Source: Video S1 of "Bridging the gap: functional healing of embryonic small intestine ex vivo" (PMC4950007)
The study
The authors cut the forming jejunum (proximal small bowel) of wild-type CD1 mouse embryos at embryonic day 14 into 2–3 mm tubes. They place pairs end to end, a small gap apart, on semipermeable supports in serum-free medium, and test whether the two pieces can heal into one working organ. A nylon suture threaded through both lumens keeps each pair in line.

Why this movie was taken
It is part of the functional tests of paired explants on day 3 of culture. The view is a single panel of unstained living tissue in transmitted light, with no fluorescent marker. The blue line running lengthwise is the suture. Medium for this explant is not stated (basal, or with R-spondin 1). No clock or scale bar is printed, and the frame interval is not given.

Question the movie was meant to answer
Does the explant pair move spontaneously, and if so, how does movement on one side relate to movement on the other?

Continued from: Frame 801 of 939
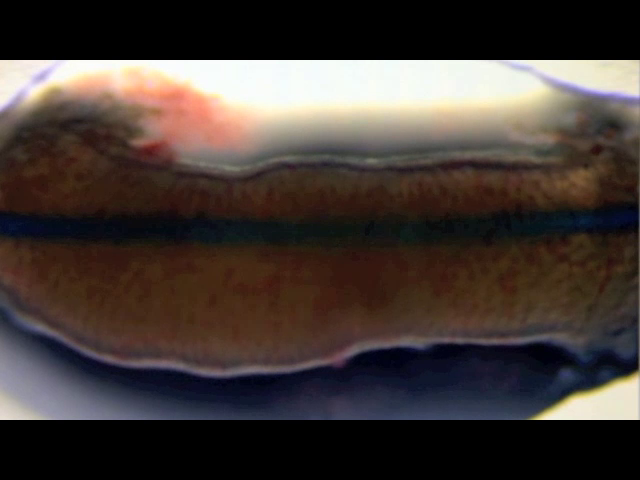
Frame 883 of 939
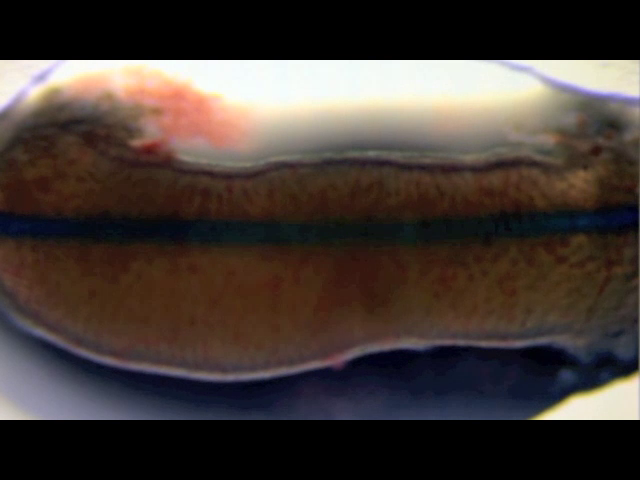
The broader side contracts along most of its length at once, then relaxes fully, and the narrower side starts a new outward wave. On the broader side, the belly carries two indentations early in the interval, and the upper trough opposite the inner one reaches its deepest point shortly afterwards. Both margins close there by about 6% of the tube's width in all, the clearest ring on this side. The outer end peaks within about 15 frames of the belly, much sooner than the 40–50 frames seen before, so this contraction looks nearly simultaneous and is only weak evidence for an outward wave. Faster conduction, or several sites excited together by stretch, could explain it. The whole wall then refills and ends smoothly convex.

On the narrower side, the trough left near mid-length flattens as the broader side contracts. From about midway, a fresh shallow trough forms around the usual notch site and shifts outward while the wall behind it rises. This supports outward conduction again on this side, although displaced contents could also carry the fold.

The narrower side has therefore used both directions. The step returns to its resting position as the tube relaxes, and nothing crosses the middle in this later part.

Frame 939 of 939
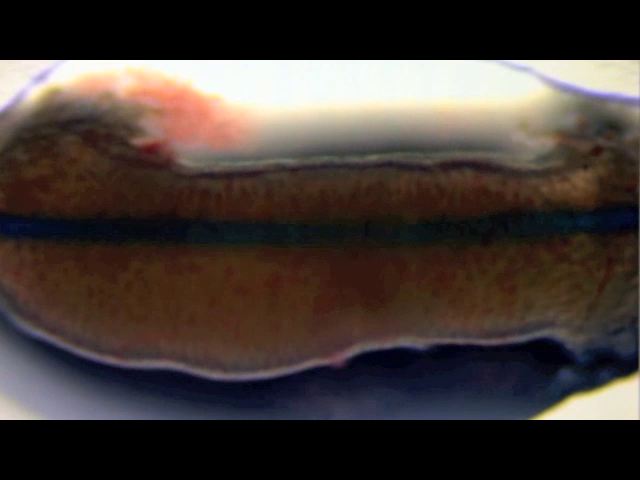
The narrower side finishes an outward wave as the broader side begins another belly contraction. The trough in the narrower side's upper wall continues outward until it lies near the attachment, with a low dome following behind. The lower wall at that end draws in at the same time, so the muscle probably closes as a ring, and the smooth passage strengthens the case for conduction through coupled circular muscle. Refilling behind the trough contributes to the dome.

On the broader side, the lower wall indents along the belly late in the interval, at about the usual starting site, and deepens to the last frame, so whether this contraction travels is not recorded. A fold near the middle and the upper wall beside it sink over the same frames. The upper contour there has become almost level, so I was wrong to lean towards resting shape: much of the usual trough was probably tone or active folding.

The movie therefore supports spontaneous, recurrent activity on both sides. Their relative timing has slid from broader side first to narrower side first, as two unequal rhythms would do, yet shallow troughs have also passed mid-length. Weak coupling across the middle is plausible but unproven while the seam is uncertain.

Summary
A pair of embryonic jejunum pieces threaded on the suture contracts spontaneously and repeatedly. Circular muscle probably generates this, with activity spreading between coupled muscle cells as in other fetal mouse gut (PMC11458798); neither nerves nor calcium were tested here. No clock is printed, so times are frame numbers.

The broader side's outer end contracts seven times, peaking near frames 19, 131, 249, 365, 497, 653 and 821; an eighth contraction begins on the belly by 939. From the second contraction on, a belly indentation usually comes first, weakly at about 95, 195 and 329 and strongly at 459, 603 and 807. The lag to the outer end is mostly 35–55 frames, but only about 15 in the last. Intervals lengthen from about 115 to 170 frames.

The narrower side repeatedly notches just beyond mid-length, and its outer end closes on both walls near frames 78, 160, 270, 377, 501, 632 and 770. Its troughs often travel outward (43–87, 351–385, 885–939), but sometimes toward the middle (627–657, 761–797). The upper wall between the sides sometimes bulges (263, 345, 761), probably from displaced contents or buckling.

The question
Largely answered for movement, partly for coordination. Both sides move spontaneously: compare the broader side's lower wall at 195, 365, 459 and 497, and the narrower side's upper wall at 47, 75, 453 and 499. Their timing slides steadily. The narrower side's outer end trails the broader side's by about 60 frames in the first contraction, matches it near 500, and leads by about 50 in the last. Two rhythms of unequal period would do this; a fixed link would not.

Activity nevertheless passes mid-length at times. A shallow trough moves from broader to narrower along the upper wall, slightly at 380–403 and clearly at 503–553 and 635–657. In 761–820 the order is narrower, middle, broader, though not as one unbroken trough. These troughs are small, and the lower step moves only about 1–2% of the tube's width. Weak muscle coupling fits, but neural connection, stretch and displaced fluid remain possible. The seam is uncertain: it may be the mid-length step, or the ragged tissue at the narrower side's outer end, in which case these crossings lie within one piece.

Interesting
1. The two sides drift in phase although troughs pass between them. Weakly coupled oscillators would do this. High confidence in the drift, low in the coupling. Recutting at the suspected seam while recording both ends, with a dye or histology marking the seam, would test it.

2. Direction is not fixed. The belly appears to send activity both ways, the narrower side reverses direction, and opposing troughs meet just beyond mid-length near 657. In embryonic mouse midgut, calcium waves start at random points and spread both ways (PMC11458798), and in chick gut meeting waves cancel (PMC5319669). Moderate confidence; the belly-to-outer spread is a sequence of two sites with no visible trough between them. Calcium imaging would test it.

3. The rhythm slows as belly indentations become larger. Cooling or a changing medium could slow pacing, and a longer rest could allow stronger contractions. High confidence in the slowing, low in the cause. Recording at controlled temperature, with and without tetrodotoxin to block nerves, would test it.

